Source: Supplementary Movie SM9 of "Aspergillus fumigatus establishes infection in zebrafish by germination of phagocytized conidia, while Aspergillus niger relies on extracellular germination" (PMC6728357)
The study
The authors inject conidia (spores) of Aspergillus fumigatus or A. niger into the hindbrain ventricle of zebrafish embryos, which have innate immune cells but no mature lymphocytes yet, and compare infection and immune cell responses between the two species and between wild-type strains and mutants lacking galactofuranose, a sugar of the fungal cell wall.

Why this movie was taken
It follows neutrophils after injection of the A. fumigatus ∆glfA mutant, which cannot make galactofuranose. Green: neutrophils, presumably the Tg(mpx:GFP) line. Red: fungus carrying a red fluorescent protein. Grey: brightfield. Single panel; live confocal time-lapse, 20x objective, embryo anaesthetised in agarose. The standard dose was about 150 conidia at about 28-30 hours post fertilisation; dose and host line are not restated for this movie. The printed clock (hours:minutes, matching hours post infection) runs from 04:00 to 23:56, about 3 min per distinct frame, calculated from the frame count. No scale bar.

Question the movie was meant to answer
How do neutrophils behave in embryos injected with the mutant conidia over this period, and what happens to the fungus?

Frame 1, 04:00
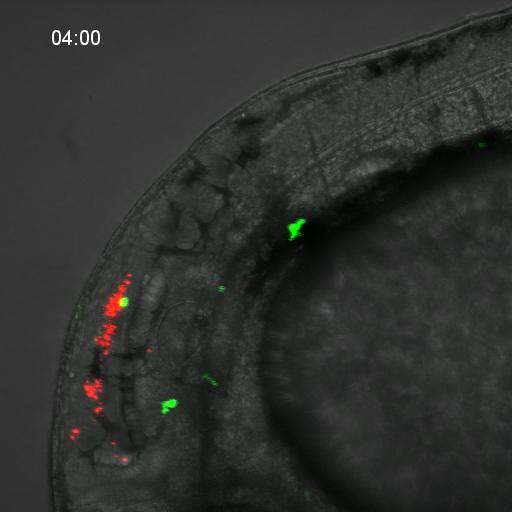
The hindbrain ventricle of this zebrafish embryo is a fluid-filled space into which *A. fumigatus* ∆glfA conidia have been injected, so clearance rests on innate phagocytes alone. In zebrafish, macrophages usually take up resting conidia, while neutrophils crawl in from blood or tissue and matter most once spores swell and germinate, because hyphae are too long to engulf. Macrophages carry no label here, so their part can only be inferred. Lacking galactofuranose, the mutant has an altered wall, which could change how it adheres, grows and is recognised by host cells; the movie tests how neutrophils respond and whether the fungus persists.

At 4 hours the fungus is still in spore form: the red fluorescent protein marks grains and clumps strung along the dorsal hindbrain, with a few outliers deeper near the otic vesicle, and no filaments. Some clumps may be spores gathered inside macrophages, or simply stuck together. Neutrophil recruitment is sparse. One compact, rounded neutrophil lies against the largest clump, though overlap does not prove uptake. The others remain away from the fungus: an irregularly shaped cell sits at the yolk margin, another lies in head tissue near the otic vesicle, and fainter ones are probably partly out of focus.

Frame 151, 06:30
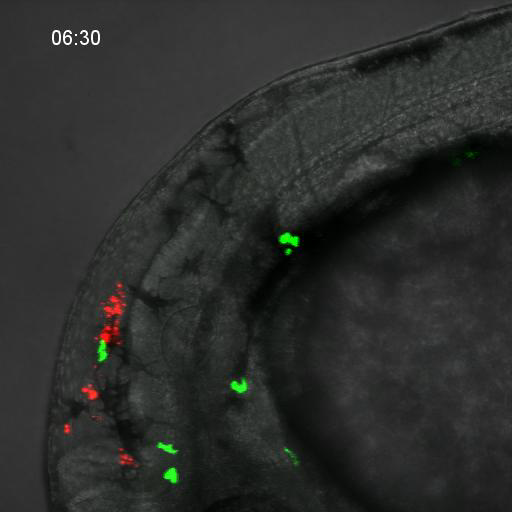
Neutrophils are surveying the infected head, but they are not swarming on the spores. One labelled cell travels down the largest clump to the end facing the front of the head within about 15 minutes, briefly meeting another that approaches from the skin side. It, or a replacement, stays there for two hours, mostly rounded and finally elongated. Early overlap with fungal signal mostly gives way to side-by-side contact, which argues against it having filled up with spores. A different neutrophil comes close to the next clump around 04:50 and seems to turn back into head tissue; another joins the resident cell from about 05:50 to 06:15. Others crawl between the otic vesicle and the yolk, changing shape as they go, while a small group stays at the yolk margin.

The ∆glfA fungus remains as grains and clumps without hyphae, so it probably offers few germination-linked attractants. Its detectable area falls by about a quarter, and the main clump separates into two looser parts while some outlying clumps look tighter. Redistribution by unlabelled macrophages, uptake, focus and embryo growth could all contribute. Clearance is not established.

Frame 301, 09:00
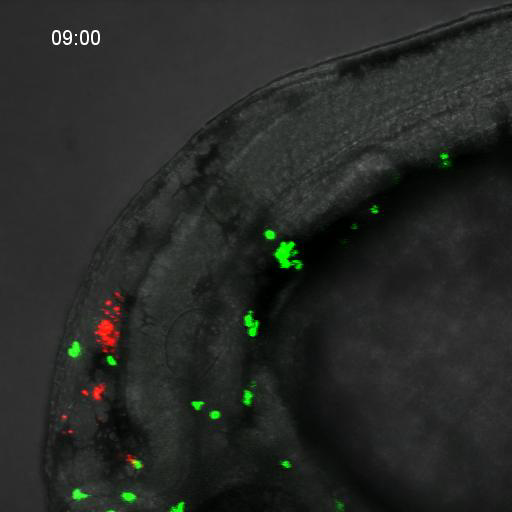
Neutrophil traffic into the head has roughly doubled since 06:30, and one cell patrols the main ∆glfA clump instead of paying a short visit. It enters from the front end at about 07:28 and travels to the opposite end and back three times by 09:00. When it steps clear of the spores at 09:00 it carries no detectable fungal signal, so 90 minutes of close contact ends without evident removal. This looks like active searching without a cue strong enough to hold the cell, and the others do not join it as a swarm.

The long-resident neutrophil leaves the front end by about 08:10, when one, probably the same cell, touches the next clump until about 08:40. From about 08:54 another contacts the small group nearest the midbrain.

Transient rows of rounded spots beside the otic vesicle, around 07:20 and 08:10, suggest neutrophils travelling in a vein; one fast cell caught at successive focal planes could inflate the count. The group at the yolk margin has also grown, probably through mobilisation, though normal neutrophil development could contribute. The fungus persists as grains without hyphae, so germination is unlikely to explain the increase.

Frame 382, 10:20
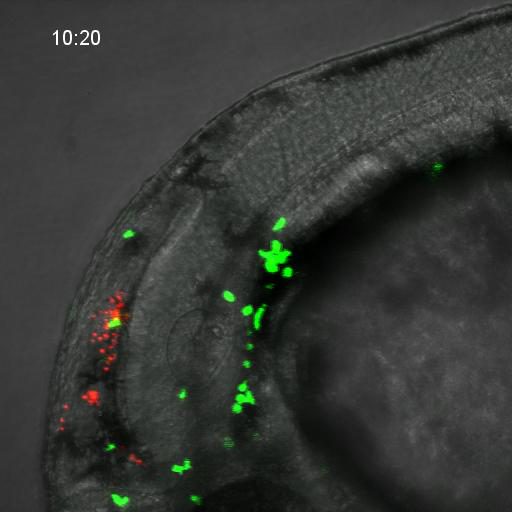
Neutrophils keep hold of the main ∆glfA spore clump, though still one or two at a time and not as a swarm. At 09:00 one sits just off its front end; by 09:14 it, or a close successor, is back on the clump and moves along it. A second cell enters from the skin side at 09:22, crosses to the outer front edge and has gone by about 09:46. Two cells are again present from about 09:52 to 10:08. Contact therefore comes from a few cells that wander along the spores. Other neutrophils pass along the dorsal tissue, and one lies well behind the clump by 10:20, so arrival does not commit a cell to stay. The group nearest the midbrain is contacted repeatedly but its fungal signal remains, while the intermediate clump attracts no visible contact.

The main clump has loosened into separate grains toward its front. Neutrophils may be dislodging or carrying spores, but unlabelled macrophages or focus could also explain this. No hyphae appear, and spore killing is not shown.

More neutrophils gather at the yolk margin and in a line beside the otic vesicle, probably along a vein, so supply exceeds recruitment to the spores.

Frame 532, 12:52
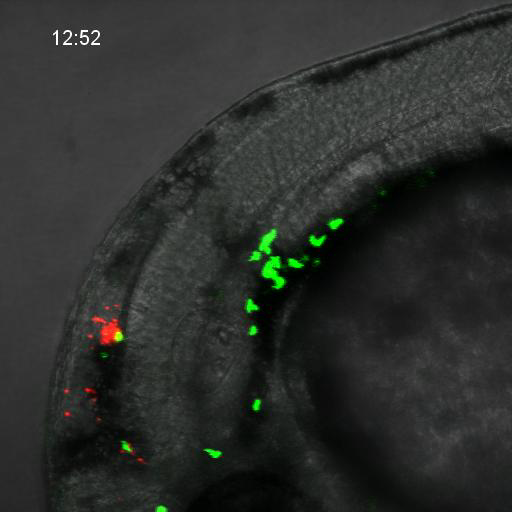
The scattered ∆glfA spores are being gathered into a tighter mass while one or two neutrophils work at its front edge. Loose grains still lie ahead of the main cluster at 11:12. Around 11:32 a neutrophil moves onto them, and by 11:36 they are gone; fungal signal then overlaps the stretch between that cell and the cluster until about 12:00. This is good circumstantial evidence that the neutrophil took up or pulled back those grains, although an unlabelled macrophage could have held them. The cluster packs further by 12:52, with neutrophils in contact or close to its front throughout and one now overlapping its inner edge.

The intermediate clump shrinks gradually between about 10:50 and 11:40 to a small, dim bar without visible neutrophil contact. Redistribution or macrophage action could explain this, and so could spreading skin pigment, which darkens that area and can absorb fluorescence; killing is unproven. Neutrophils repeatedly overlap the group nearest the midbrain, yet some fungus persists there. No hyphae are evident.

The line beside the otic vesicle thins while more neutrophils spread along the yolk margin, away from the spores, so recruitment remains limited.

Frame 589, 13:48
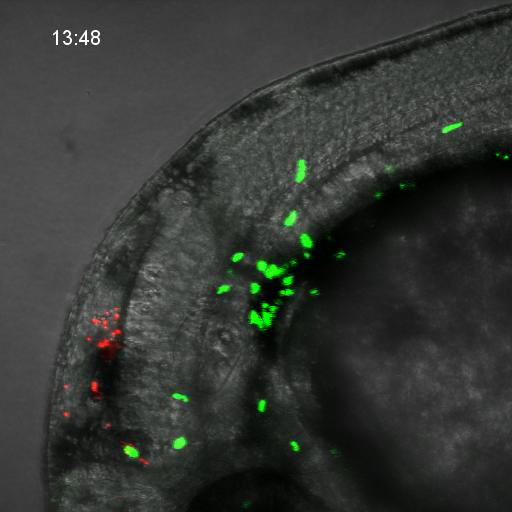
Neutrophils are moving through the head in greater numbers, but they are leaving the main ∆glfA spore cluster rather than massing on it. The cell overlapping its inner edge is gone by 13:00. A faint one lingers at the front until about 13:28, when another briefly touches the outer side, and by 13:48 none overlaps. The cluster loosens again from about 13:20, while largely free of neutrophils, so unlabelled macrophages moving apart with their spores are a plausible cause, though a focus shift may contribute. This reversal makes spore swelling a poor explanation for the earlier packing.

Contact is steadiest at the group nearest the midbrain, where a neutrophil overlaps the spores throughout, yet fungal signal remains. Others pass the outlying grains or cross nearby brain tissue without settling. No hyphae are evident.

The group at the yolk margin spreads out: some neutrophils appear beside the otic vesicle and elongated ones appear toward the trunk, far from the spores. This suggests general mobilisation or patrolling more than directed recruitment, though their origin is unclear.

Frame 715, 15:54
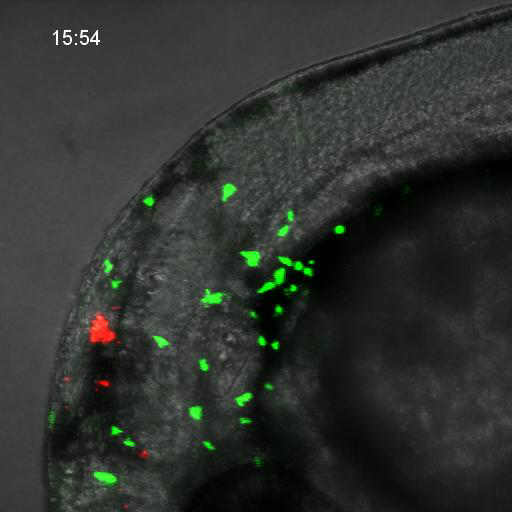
The main ∆glfA spore cluster is drawn into one dense mass without visible neutrophil help. Its rear grains are still separate at 14:40, then most merge within about ten minutes, and the last join by about 15:30. Between 14:00 and 15:54 no neutrophil overlaps the cluster, so neutrophils are unlikely to be doing the packing. Unlabelled macrophages carrying spores together are the likeliest cause: in the authors' companion movie of the same mutant, labelled macrophages holding spores gather into one tight mass, and in other *A. fumigatus* infections of zebrafish, dense macrophage clusters inhibit germination (PMC6091969). The mass also looks brighter and fuller. It may have moved clear of dark pigment, but spore swelling or very short germ tubes cannot be excluded, although no hyphae extend from it.

Neutrophils meanwhile spread from the yolk margin through tissue around the otic vesicle and into the hindbrain. Two settle just behind the cluster from 15:32 without touching it, so the cells can get close yet do not swarm. At the group nearest the midbrain, steady contact ends by 14:52; a small fungal remnant persists with neutrophils nearby again at 15:54. Its reduction could reflect uptake, transport or focus; killing remains unproven.

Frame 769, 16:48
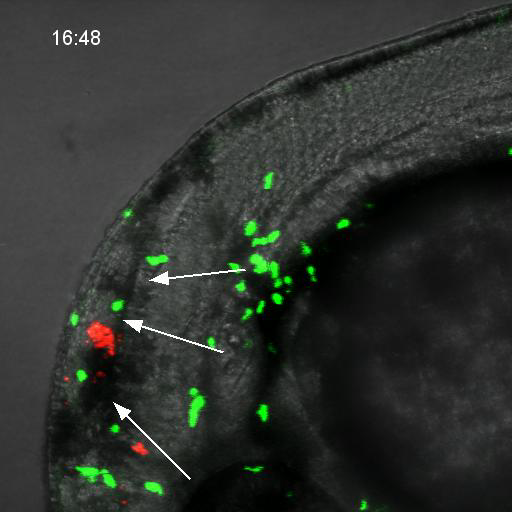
Neutrophils now converge on the ∆glfA spores from several sides, and contact with the main cluster resumes after about three hours almost without any. The authors' arrows, added at 16:48, point from the tissue around the otic vesicle and the front of the head toward the dorsal hindbrain. This fits chemotaxis toward infected tissue, though individual paths are hard to link.

Neutrophils touch the intermediate clump at 16:10–16:18, after only a brief touch earlier. Another reaches the main cluster's front edge by 16:20, one overlaps its centre at 16:30 and two flank its front at 16:40. By 16:48 none overlaps, though several remain close, so contact is still brief rather than a stable swarm.

The cluster's front edge breaks into grains as neutrophils arrive; they may be disturbing it, but the cluster has also loosened without them. The intermediate clump fades around a second touch at about 16:46, through dispersal, uptake, or dark pigment spreading over it. No hyphae are evident, so germination too early to resolve, or signals from macrophages, could be drawing neutrophils in. Many still gather behind the otic vesicle.

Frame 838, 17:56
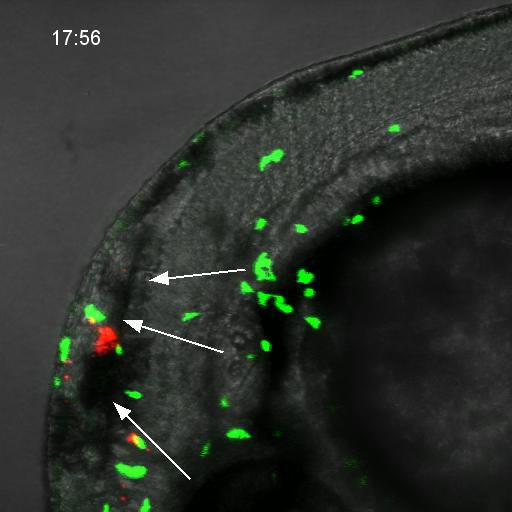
Neutrophils now visit the main ∆glfA spore cluster repeatedly, but each contact is short, so recruitment has strengthened without becoming a stable swarm. One overlaps the cluster at 17:00, one at its rear edge at 17:22 with others just behind, none at 17:34, and one again at 17:46. By 17:56 a larger neutrophil coincides with fungal signal at the rear edge and a smaller one touches the inner side. This could mean spore uptake or cells lying above one another.

The intermediate clump moves as a unit: between about 17:02 and 17:10 it travels back to the front of the main cluster and joins it, with neutrophils on either side. A phagocyte is probably carrying it, either one of these neutrophils or an unlabelled macrophage. In the opposite direction, small grains separate from the cluster's rear and outer side from 17:00, and one appears further toward the trunk beside a neutrophil at 17:34. A neutrophil touches the group nearest the midbrain at 17:12, and one overlaps it at 17:56.

The main cluster persists without hyphae, so the fungus is contained but not evidently cleared. Many neutrophils remain behind the otic vesicle, and others wander trunkward, which suggests that any attractant guides only some of them.

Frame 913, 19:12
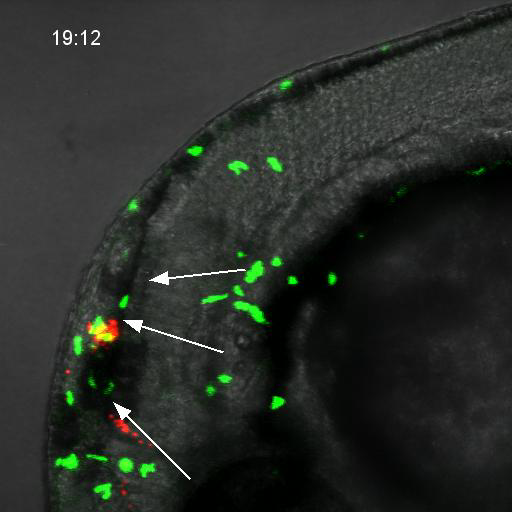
Neutrophils now hold contact with the main ∆glfA spore cluster instead of visiting and leaving: at least one touches or overlaps it throughout. Three sit around its edge at 18:34, overlap sites occupy its rear and front at 18:48, and by 19:12 neutrophil signal covers much of its centre. Cells may still replace one another, and this remains a small gathering rather than a large swarm. The broad overlap fits neutrophils pushing among the spores or engulfing some, but cells lying above them would look similar.

The group that had lain nearest the midbrain is being transported toward the main cluster. Neutrophils hug it from 17:56 to 18:16 while it moves about three neutrophil widths by 18:30, leaving a row of single grains along its path. It keeps moving for some minutes after the last neutrophil detaches, so an unlabelled macrophage is the likeliest carrier, though neutrophils could have started or helped the move.

At the front of the field, a further group of grains has come into view, now the one nearest the midbrain. A faint short fungal line appears there by about 19:00, too short to call a germ tube.

Other neutrophils line the dorsal margin and gather toward the front of the head, while many remain behind the otic vesicle, so supply still exceeds engagement.

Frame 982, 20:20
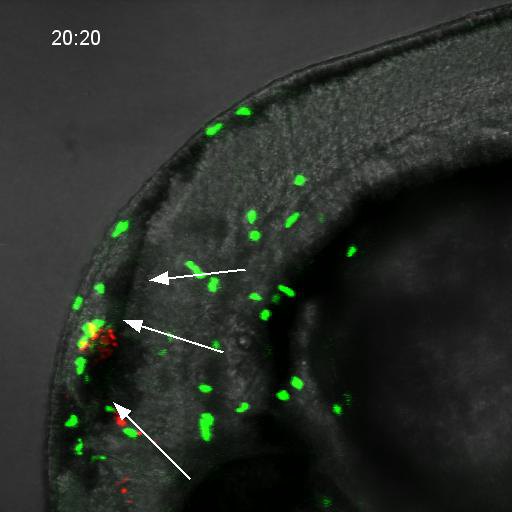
Neutrophils keep continuous hold of the main ∆glfA spore cluster, but the contact narrows from broad coverage to its rear and outer side. At 19:24 several overlap sites cross the cluster; from 19:58 to 20:20 a larger patch, probably two or more neutrophils, stays at the rear and outer part. Lasting contact fits local retention by spores or inflamed phagocytes, although individual cells may be replaced. The inner part becomes dimmer and granular where dark pigment lies, so light absorption may explain this as well as dispersal, spore damage or focus. No hyphae emerge there, and killing remains unproven.

The first probable germination begins in the group now nearest the midbrain. A thin fungal line there grows from less than one to nearly two neutrophil widths by 20:20, while few neutrophils stay beside it.

The displaced clump ahead of the main cluster compacts by 19:36 with little neutrophil contact. Neutrophils touch it by 19:46 and flank it at 20:20, yet it persists. A grain that had lain near the skin since early on runs into the main cluster at about 20:12 with no neutrophil attached. Both movements favour unlabelled macrophages.

Many neutrophils spread from the gathering behind the otic vesicle, so most still patrol rather than commit to the fungus.

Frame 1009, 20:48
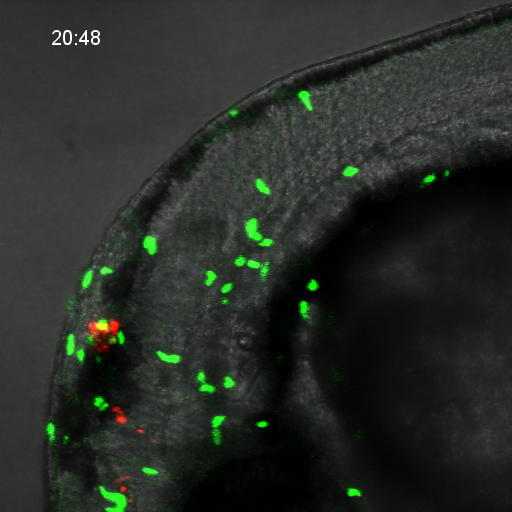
Neutrophils disengage from the main ∆glfA cluster after a brief gathering, leaving a small focus of sustained contact. They crowd behind it, with three along its rear edge at 20:34, and one presses into its inner rear corner at 20:40. By 20:44 most have left that edge. An elongated neutrophil, probably one that had reached the cluster, crawls back into deeper tissue by 20:48, so approach is reversible and any attraction is weak or competing with other cues.

A compact overlap persists at the cluster's rear throughout. It could be a neutrophil holding spores, or an unlabelled macrophage containing neutrophil material and spores. The previously dim inner part brightens again, which argues against spore loss there and favours rearrangement, focus or pigment.

The displaced clump ahead loses its touching neutrophils by 20:44, yet its fungus remains. In the group now nearest the midbrain, the thin fungal line persists at about two neutrophil widths. Long, irregular neutrophils crawl over and beside it from 20:40 but do not yet hold it. This is probably a short hypha, so the fungus is mostly restrained but no longer entirely dormant.

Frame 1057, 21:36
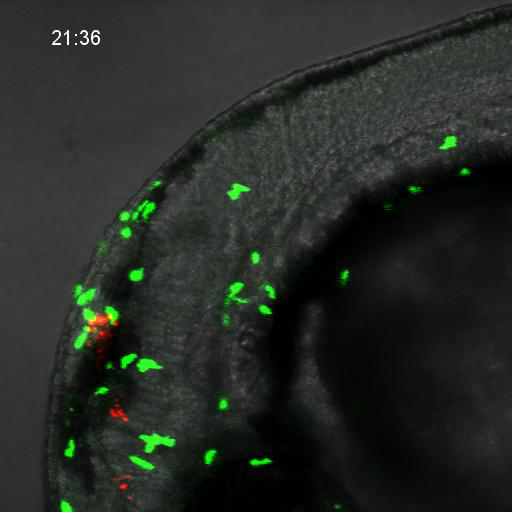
Neutrophils regroup around the main ∆glfA cluster, but individual holds on the spores still break. The compact overlap shifts from the cluster's rear to its inner rear corner by 21:12 and has nearly vanished by 21:28, so it was not a permanently lodged cell. Neutrophils line the outer side meanwhile, and by 21:36 several press on the rear and outer edges, with slight overlap again at the inner corner.

The clearest candidate for handling of spores by a neutrophil is just ahead of the displaced clump. Two stray grains lie apart there at 20:54. A neutrophil covers the farther one at 20:56–20:58, then reaches the nearer one by 21:00–21:04 with fungal signal inside its outline. When it leaves at 21:06, two grains lie side by side and the farther site is empty. It probably carried one grain to the other and released it. The pair then closes on the clump and joins it by about 21:20, with a neutrophil touching only the clump at 21:14, so a macrophage may have taken over.

In the group now nearest the midbrain, the hypha exceeds two neutrophil widths. Neutrophils lie along it at 21:00 and 21:28, then leave.

Neutrophils behind the otic vesicle bunch tightly at 21:12–21:20 with no visible fungus, then disperse as others line the dorsal margin behind the cluster.

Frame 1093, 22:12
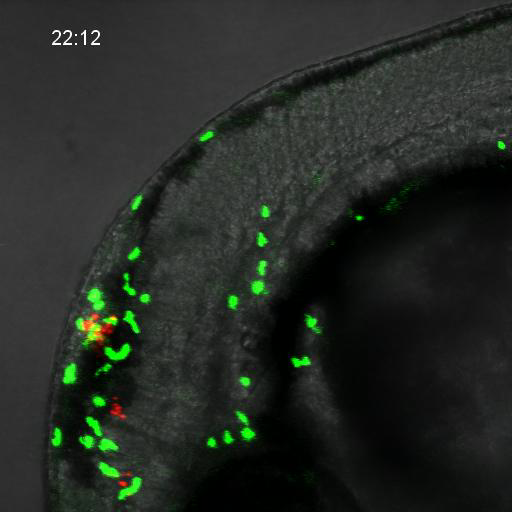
Neutrophils keep arriving at the main ∆glfA cluster, and one probable track shows an approach directly. A branched cell in deeper hindbrain at 21:54 advances by similar steps through 22:00 and 22:06, and is probably the curved cell beside the cluster's inner front edge at 22:12. Splitting and reforming pseudopods while holding course fits chemotaxis, though one track does not identify the attractant.

At the cluster, contact remains changeable. Overlap is slight at 21:42, broad over the rear at 21:48, central at 22:00, at the outer rear corner by 22:06 and central again at 22:12. Neutrophils are probably probing or replacing one another, and uptake is unproven.

In the group now nearest the midbrain, the hypha reaches about two and a half neutrophil widths, and the bright round spore beside it becomes oval, which suggests a second germination. Neutrophils gather around these spores, overlapping them at 21:42 and flanking them at 22:12, as expected if growing fungus exposes stronger signals, though they also came before.

The clump ahead of the main cluster is touched around 21:42–21:48, then left nearly unchanged, so contact does not ensure removal. Rows of rounded cells reappear near the otic vesicle, probably in vessels.

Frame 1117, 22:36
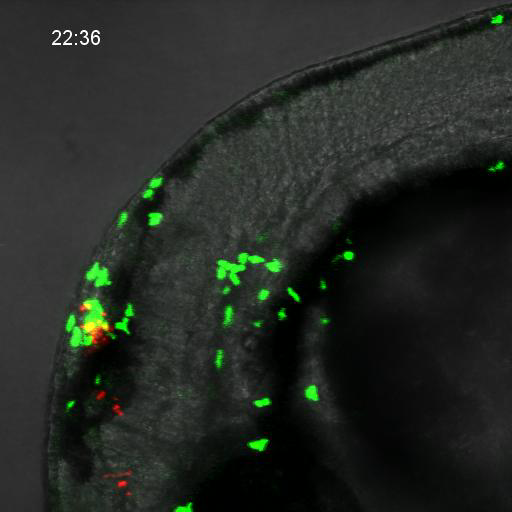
Neutrophils now build up on the main ∆glfA cluster rather than just probing it, the closest approach to a small swarm so far. From 22:20 a compact mass covers the rear part, and overlap persists through 22:36 as more cells pack along the outer side. This fits local retention, perhaps reinforced by neutrophil signals, but the front grains stay mostly uncovered and uptake remains unproven.

At the clump ahead, a neutrophil overlaps the spores at 22:24, then a grain lies apart toward the outer side by 22:28, beside a neutrophil. By 22:36 the neutrophils have left and the grain remains, so they probably dislodged it without keeping it, although an unlabelled macrophage could have moved it.

Neutrophils leave the group nearest the midbrain by 22:24, exposing its growing fungus: the thin hypha is now over three neutrophil widths long, and the neighbouring spore is clearly elongated. Steady lengthening over about three hours fits germination rather than a focus change. Hyphal growth therefore does not yet hold neutrophils here, while the main cluster, with no resolvable filament, does.

Neutrophils also bunch near the otic vesicle at 22:36 without visible fungus, so other cues or vessels still hold many.

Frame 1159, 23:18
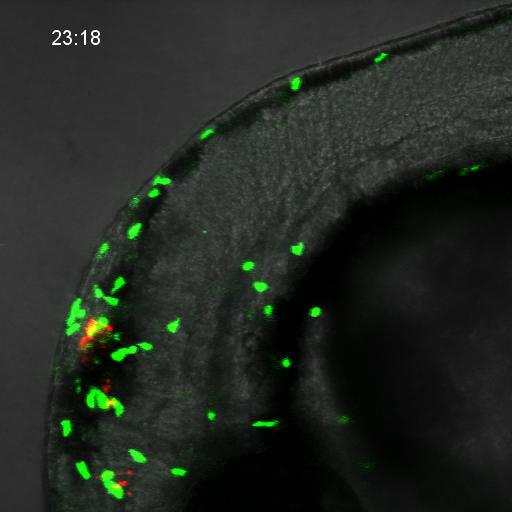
Neutrophils spread their effort across all three visible ∆glfA spore groups, and the small swarm at the main cluster shrinks instead of growing. The bunch near the otic vesicle thins by 22:44 as elongated cells appear between it and the cluster, so some probably moved to the spores. The broad overlap at the cluster's rear lasts to 22:50, then contracts to a smaller patch that persists to 23:18, with other neutrophils close by.

At the clump ahead, a neutrophil covers a grain at 22:54. A rounded one stays beside the grains from about 23:00 to 23:14, and several overlap them by 23:18. This is longer contact than before, but uptake is unproven.

In the group nearest the midbrain, the thin hypha reaches about three and a half neutrophil widths by 23:00 and the second germinating spore becomes rod-shaped. Neutrophils gather there from 22:58 and by 23:18 lie across the hypha, hiding its middle. Because hyphae are too long to engulf, this is where neutrophils would be expected to matter most, and their arrival after several hours of growth fits a response to germination. Their signals, or inflamed neighbours, could add to it.

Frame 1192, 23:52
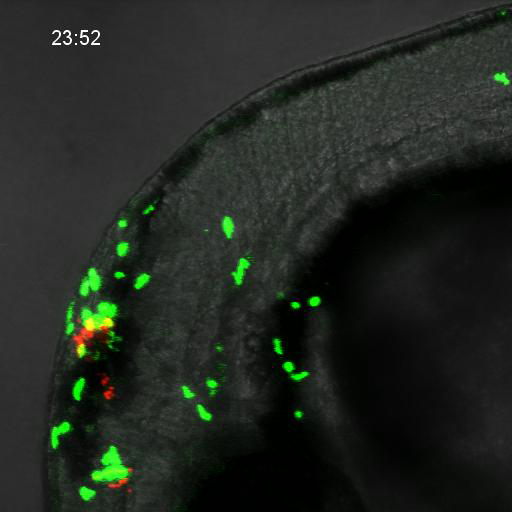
Neutrophils now gather into small clusters at two of the three ∆glfA spore groups, and the firmest gathering sits on growing fungus. In the group nearest the midbrain, cells converge from about 23:20 and lie massed along the thin hypha and against the second germinating spore to 23:52. That spore, round until about 21:30, is now a slightly curved filament about two neutrophil widths long and still lengthening beside the mass, so contact has not stopped growth. In other zebrafish infections, *A. fumigatus* germination drives neutrophil recruitment (PMC6091969); neutrophil-derived signals may then reinforce gathering.

At the main cluster overlap never lapses, and by 23:52 neutrophils pack against its rear with another overlap at its front. No filament is resolved there, although pigment and neutrophils obscure it.

Contact at the clump ahead still comes and goes: neutrophils overlap it at 23:28 and 23:46, yet its grains are bare by 23:52, so neither lasting uptake nor clearance is evident there.

Near 24 hours, most spores remain as grains and clumps, but at least two have germinated. Partial restraint, probably shared with unlabelled macrophages, is better supported than killing, and this movie alone cannot assign it to galactofuranose loss.

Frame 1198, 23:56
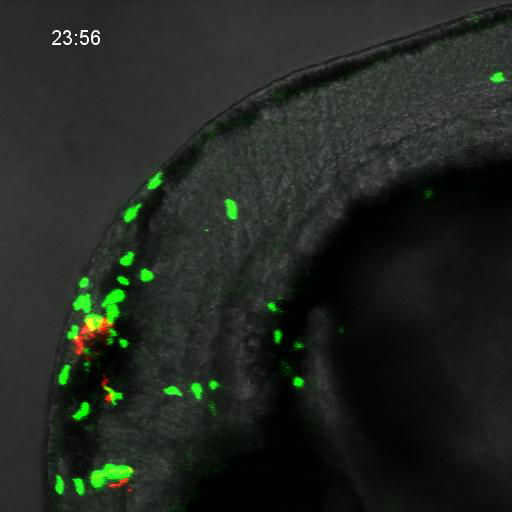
Near 24 hours, neutrophils are still exchanging contacts at most ∆glfA spores, but they keep a firm hold on the germinating ones. In the group nearest the midbrain, the neutrophil mass flattens along the line of the thin hypha and covers most of it. The second filament beside it remains exposed; no growth can be judged over four minutes. Spreading along a fungus too long to engulf fits an attack from outside, though damage to it is not shown.

At the main cluster, the overlap at the front is lost after 23:54 and the rear mass loosens into separate cells by 23:56, leaving one clear overlap at the rear. At the clump ahead, a small neutrophil touches the rear edge at 23:54. By 23:56 a branched neutrophil, perhaps the same cell, extends processes over the grains, which fits active probing or attempted uptake, though it could lie above them.

The movie ends with all three visible spore groups engaged and fungus persisting in each, mostly as grains but with at least two short hyphae. Neutrophil recruitment has clearly increased, but clearance is not shown, and the unlabelled macrophages' contribution remains unresolved.

